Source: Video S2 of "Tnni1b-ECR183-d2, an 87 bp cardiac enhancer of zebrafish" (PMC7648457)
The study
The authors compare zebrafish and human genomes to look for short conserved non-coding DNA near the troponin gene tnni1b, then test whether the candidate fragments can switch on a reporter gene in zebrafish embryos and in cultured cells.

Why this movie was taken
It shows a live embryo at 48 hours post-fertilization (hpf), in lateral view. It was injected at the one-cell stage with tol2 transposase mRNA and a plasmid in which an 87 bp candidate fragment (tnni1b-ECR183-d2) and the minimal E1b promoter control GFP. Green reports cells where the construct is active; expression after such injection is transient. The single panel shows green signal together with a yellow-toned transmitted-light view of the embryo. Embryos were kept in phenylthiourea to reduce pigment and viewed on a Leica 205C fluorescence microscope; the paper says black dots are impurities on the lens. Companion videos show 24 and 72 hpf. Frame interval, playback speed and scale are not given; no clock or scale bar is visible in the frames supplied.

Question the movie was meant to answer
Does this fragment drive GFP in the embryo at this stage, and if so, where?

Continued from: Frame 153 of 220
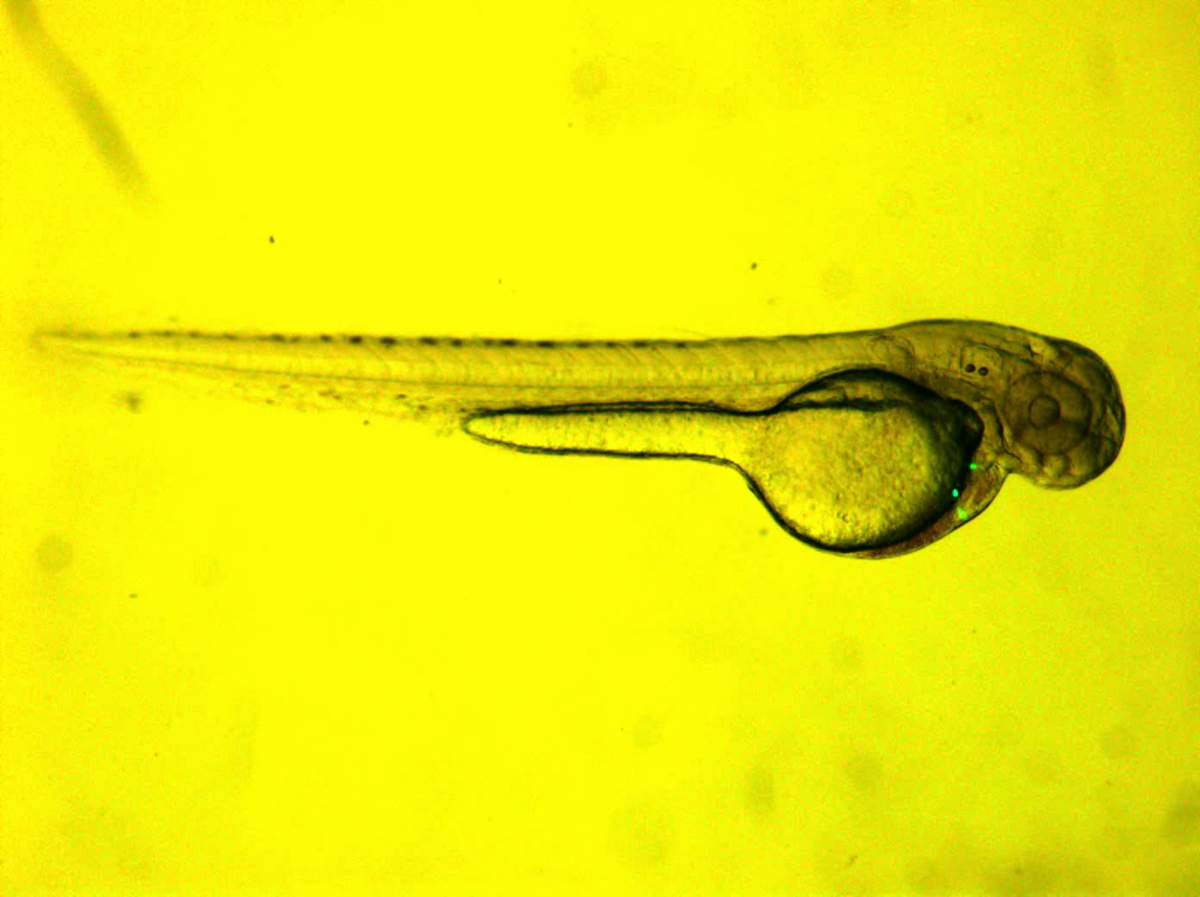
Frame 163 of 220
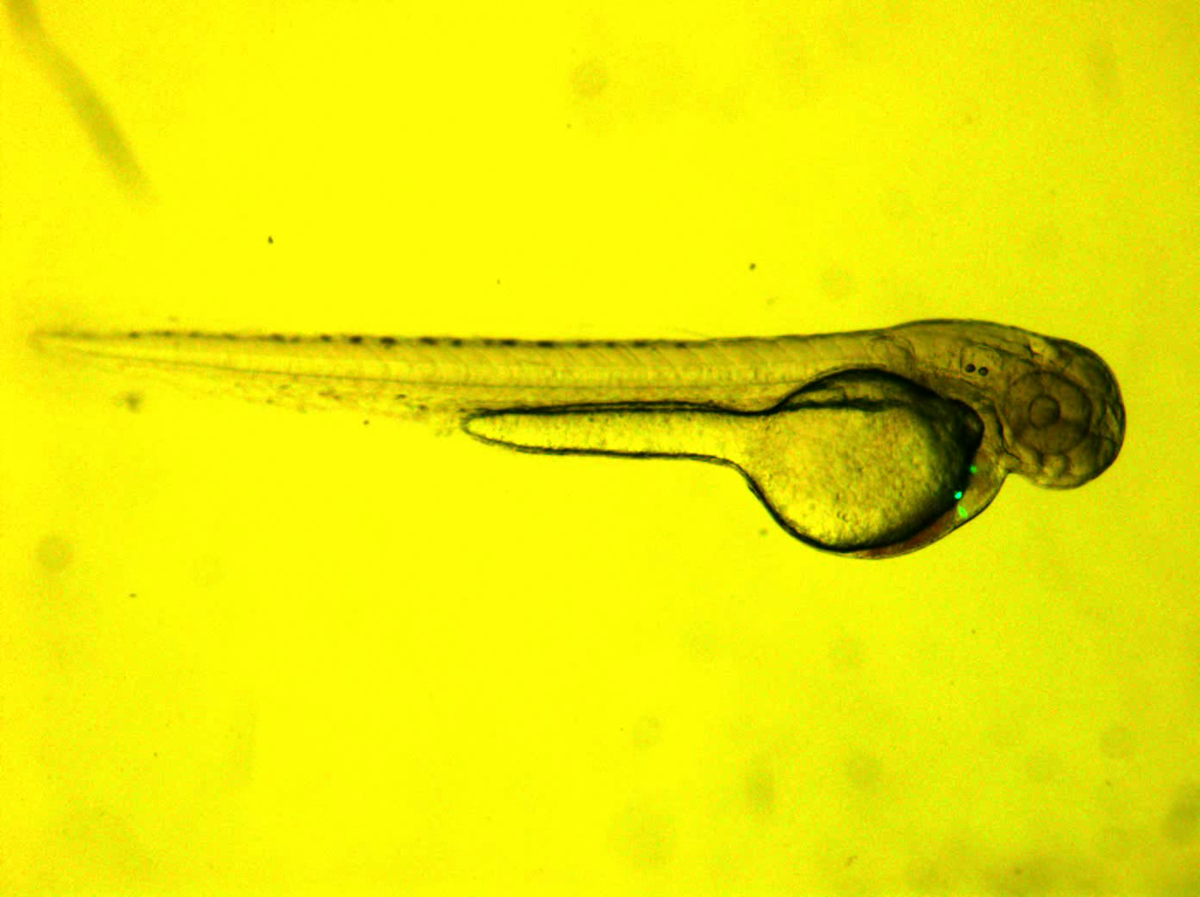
The heart has probably completed emptying of the chamber beside the GFP-positive cells, which supports reading the flattened pose as its beginning. Dense blood clears from the head side of the row while tint gathers dorsally around and beyond the cell nearest the head. Blood seems to shift between chambers. The clearing began next to the venous pool and the gain lies toward the gill arches, so the simplest reading is an atrium that contracts and fills the ventricle. The opposite, a ventricle emptying while an atrium refills, fits that order less well, though overlap leaves this a guess. The venous pool itself remains dark over the ventral yolk.

The wall shortens as the chamber pales, with the upper gap closing by under a tenth and the lower by about a fifth. The middle cell moves off the yolk edge and the ventral one enlarges slightly, so carriage and turning by the contracting loop probably add to any shortening of their own.

The upper cell rounds and dims, again best explained by cover or defocus. The emptied state appears for the fourth time, counting the opening view, and the same three cells stay bright.

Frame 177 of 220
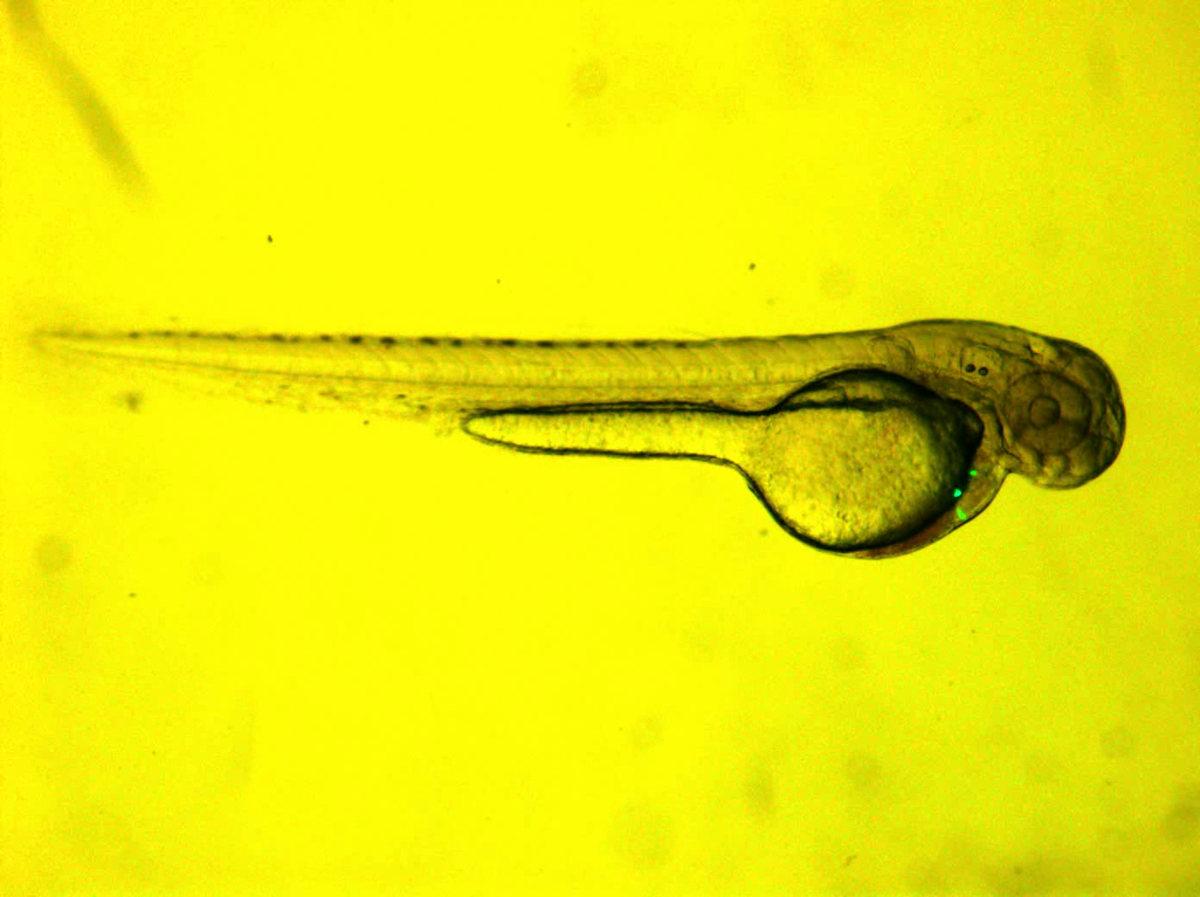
The chamber beside the GFP-positive cells has probably started refilling, as blood tint returns near the ventral cell on the side of the venous pool. The wall between the upper two cells shortens by roughly 15%: the cell nearest the head moves ventrally and flattens while the middle one shifts dorsally. The middle-to-ventral gap widens by about a quarter. The head stays still.

The part dorsal to the upper cell stays dark, so the returning blood has probably entered from the venous side and not from there. That fits an atrium beginning to refill while the ventricle is full and not yet ejecting. A full ventricle could also press the upper cell ventrally and so bring it nearer the middle one. Twisting of the loop could mimic this, and the chambers still overlap.

The upper cell regains its brightness as the pose changes, as it did on earlier passes, far faster than new GFP could be made and mature, so its dimming reflected blood cover or defocus. This refilling pose appears for the fourth time in the same order, and the same three cells stay bright.

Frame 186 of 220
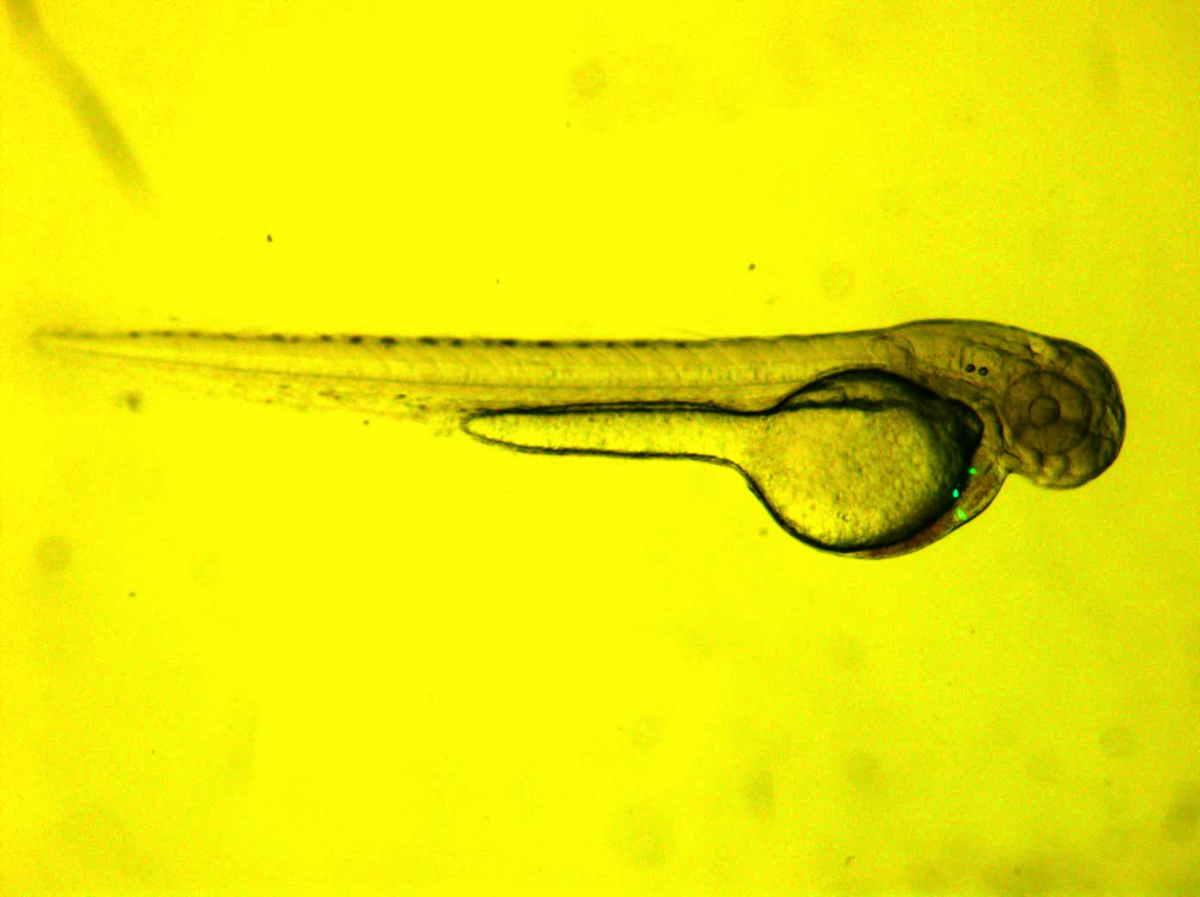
The chamber beside the GFP-positive cells probably continues to fill, as blood tint deepens across the head side of the row, while the part dorsal to the upper cell pales. The upper two cells separate by a little under a tenth and the middle cell narrows, while the ventral cell and head barely move.

The upper segment was shorter when refilling began and lengthens as the tint deepens and the dorsal part empties. An atrial wall stretched by inflowing blood could follow this order, and so could a segment pulled by a shortening ventricle; both may act at once. In embryonic vertebrate hearts, cardiac jelly lies between endocardium and myocardium (PMC6463132), and both layers deform with the beat, so motion alone cannot tell which layer carries the reporter.

This filling pose appears for the fourth time in the same order, each time with the dorsal part clearing as the chamber beside the row darkens. Such alternation is hard to explain without two chambers working in turn. GFP remains bright in the same three cells.

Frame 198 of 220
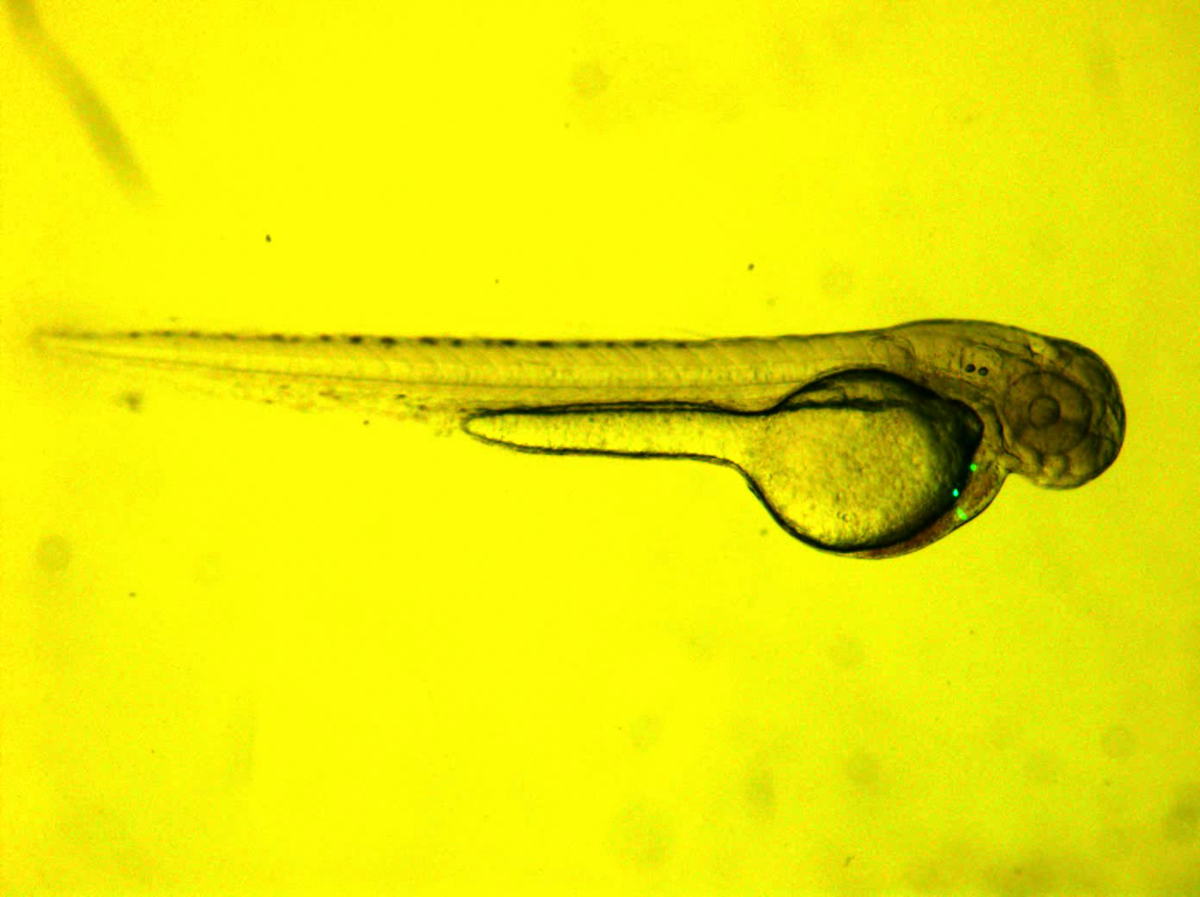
The heart wall between the upper two GFP-positive cells is probably close to its most stretched state. The cell nearest the head moves dorsally and becomes rounder, widening its gap from the middle cell by roughly an eighth. The lower two cells and the head barely shift. Blood tint still fills the chamber beside the lower cells with little change, while the part dorsal to the upper cell clears further, so the pull probably comes from that emptying part more than from added filling.

In relaxed cardiomyocytes generally, titin acts as a spring that limits stretch and stores tension for recoil. A relaxed segment could therefore be lengthened by a contracting neighbour and later help to draw it back, without contraction of the marked cells. Rotation would look similar.

This widely spaced pose appears for the fourth time in the same order. The same three cells stay bright. Their motion supports a location on or against the heart, but enhancer specificity needs many injected embryos and an E1b-only control.

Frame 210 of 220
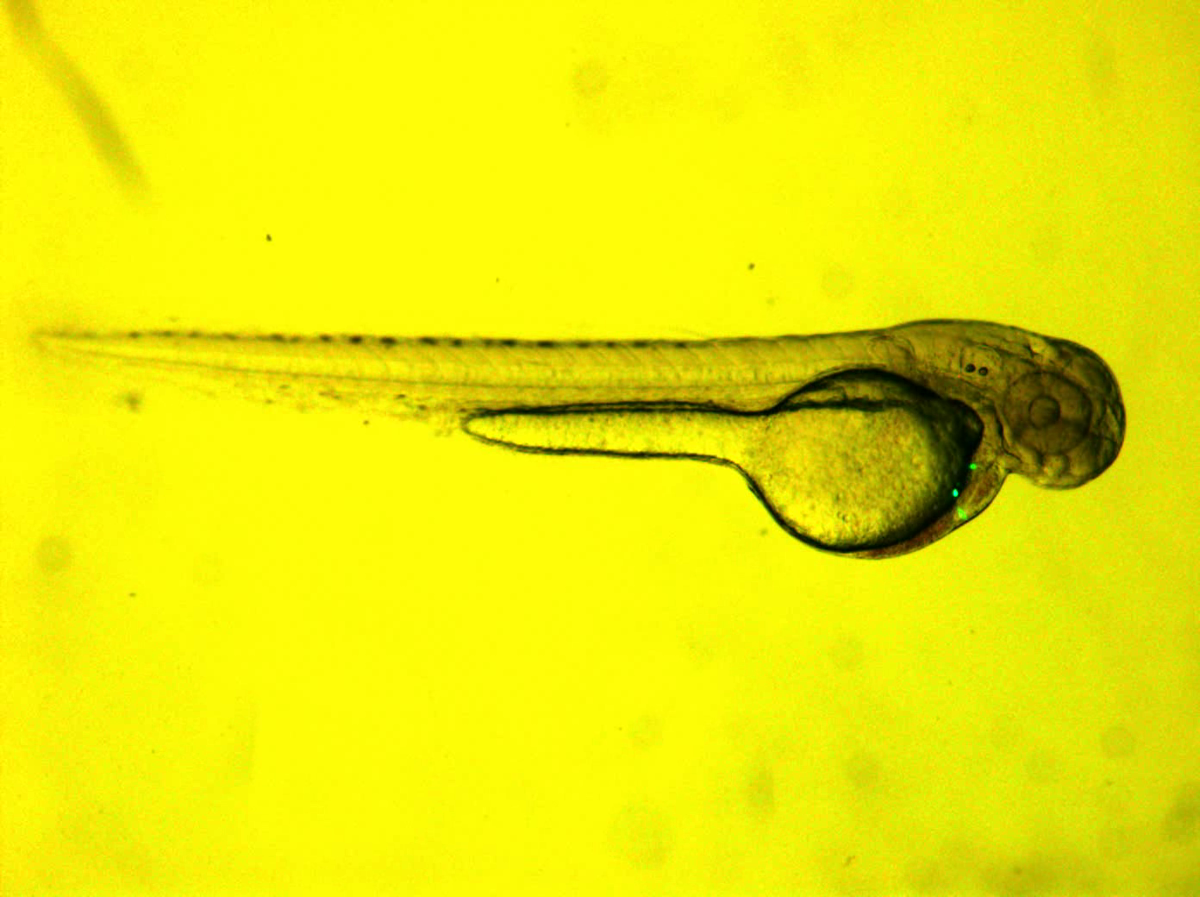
The heart is probably beginning to empty the chamber beside the GFP-positive cells again, from its venous end. Blood tint clears next to the ventral cell while the rest of the chamber stays dark toward the head, and the part dorsal to the upper cell darkens slightly. The upper cell flattens from round to a short, wide shape while its gap from the middle cell stays almost constant, so it is squeezed or turned in place. The ventral cell becomes more compact. Full emptying is not visible yet; it followed this pose on earlier passes.

GFP again stays bright in only three cells, with the faint speck beside the middle one, so this embryo shows sparse activity on or against the moving heart. In cardiac enhancers generally, factors such as Gata, Nkx2.5, Tbx5 and Mef2 bind short clustered sites, and the 87 bp fragment may do the same. That would explain activity restricted to heart muscle, but neither binding nor cardiomyocyte identity is shown here; a myocardial marker would test the latter.

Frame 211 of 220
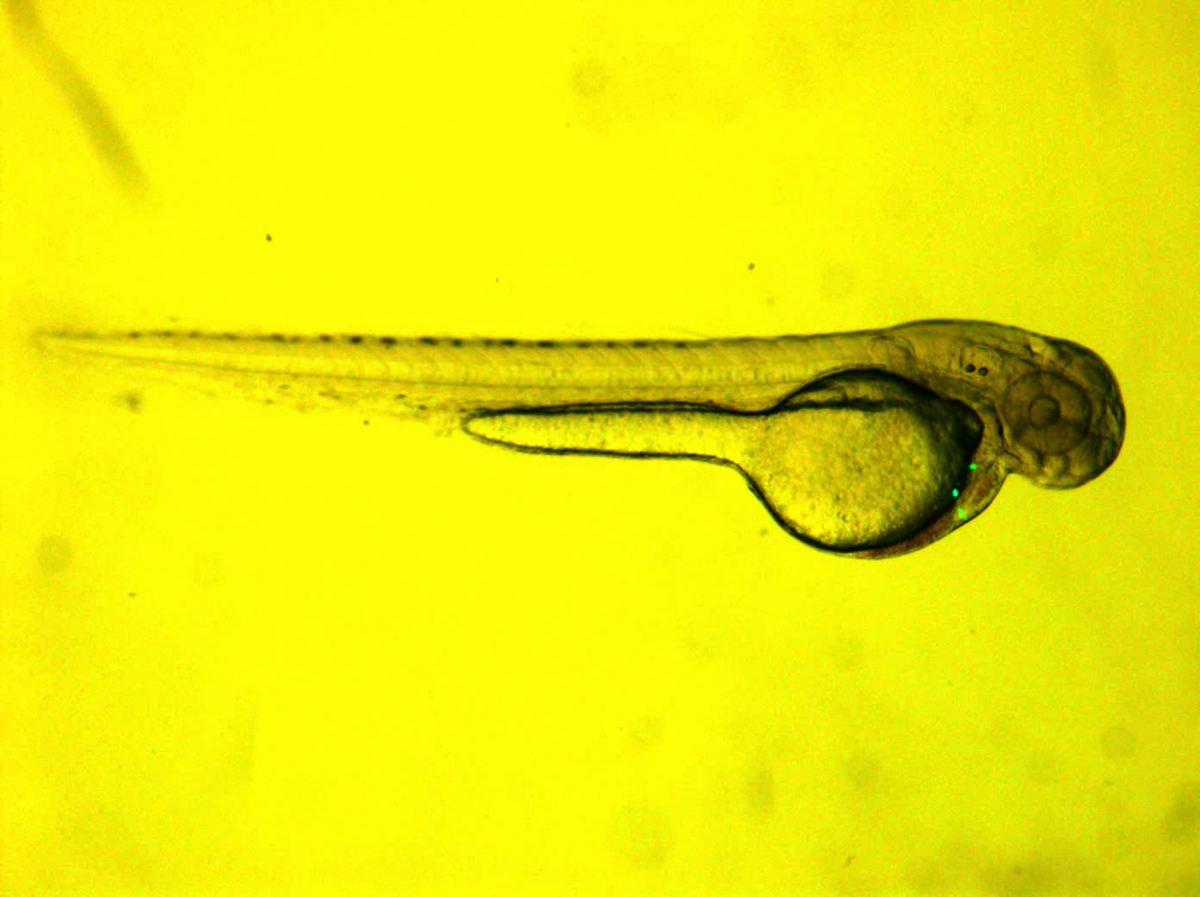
The heart shows no visible change over this single-frame step. All three bright GFP-positive cells keep their outlines and spacing, and blood still fills most of the chamber on the head side of the row, with the cleared strip next to the ventral cell unchanged. The full emptying that followed this pose on earlier passes has not occurred. A heart wall can be nearly still for a moment between filling and emptying, but the whole embryo is equally unchanged because this is the same image held over, so the stillness says nothing about cardiac timing.

The reporter pattern is also unchanged, as expected when GFP takes far longer to accumulate or decay than one frame. The trunk and tail, including their somite muscle, still show no GFP that I can see, although mosaic inheritance means those silent cells may simply lack the construct.

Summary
The embryo has a looped heart that takes venous blood from over the yolk and sends it toward the head and body. GFP brightly marks the same three cells beside the anterior yolk from frame 1 to frame 211; a faint speck beside the middle cell shows in some poses. The movie holds 20 separate views of the heart, each for several frames, and they pass through five poses in a repeating order. The chamber beside the cells looks emptied at frames 1, 47, 105 and 163. It begins to refill next to the venous pool at frames 5, 59, 117 and 177, then darkens fully at 14, 70, 129 and 186 while the part of the heart nearer the gill arches clears. It starts to empty from its venous end at 35, 94, 153 and 210. The two parts therefore fill and empty in turn, probably as atrium and ventricle. The wall moves the cells unequally: compared with frame 163, both gaps are wider at 211 and the upper cell is flattened.

In hearts generally, calcium acting through troponin switches contraction on and relaxation lets blood stretch the wall. Here the marked cells move with that cycle, but the movie does not show whether they contract. Their reporter pattern is stable; their position, shape and apparent brightness change.

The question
This movie answers partly. GFP is present at 48 hpf in the embryo carrying the fragment, in three bright cells of the pericardial region, with none that I can see in trunk muscle, brain or eye (frames 1, 47, 105, 163 and 211). Their uneven movement, repeated with chamber blood over about four passes while the eye and otoliths stay fixed, places them on or against the heart. The companion embryos also show foci in the heart region: over the anterior yolk below the head at 24 hpf and beside the blood-filled heart at 72 hpf. That is consistent with cardiac enhancer activity, probably in cardiomyocytes. Endocardium or pericardium remains possible, and an atrial position for the lower cells is only a guess. One mosaic embryo without an E1b-only control cannot show that the fragment causes the expression, or that silent tissues cannot use it.

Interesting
1. The wall segments deform differently: from frame 163 to 211 the lower gap widens by about a quarter, the upper by under a tenth. The upper gap widens most while the dorsal part clears and the chamber beside the row stays full (frames 24, 86, 140 and 198), which suggests a pull from a contracting ventricle. I am confident of the unequal motion, unsure of its cause. Fast light-sheet imaging with a myocardial membrane marker and calcium sensor would test it.

2. The heart's poses recur every five views, about 46 to 60 frames. The fine image grain does not recur with them, so this is not replayed footage. The five views may still be spread over several beats: zebrafish embryos near this age can beat about 200 times a minute at 28 °C (PMC7005164), so five views in one beat would need roughly 16 images a second. Slower sampling could change the apparent speed or even the order. Original timestamps and high-speed recording would settle it; the recurrence should not be read as one beat.

3. The middle cell is consistently brighter than the upper one. Different plasmid copy numbers, integration sites or regulatory states could explain this, with blood cover contributing; I am unsure which. The signal is clipped in these images, so the true ratio cannot be read. Single-copy stable lines with a chamber marker, and a second reporter to normalise dosage, would test it.

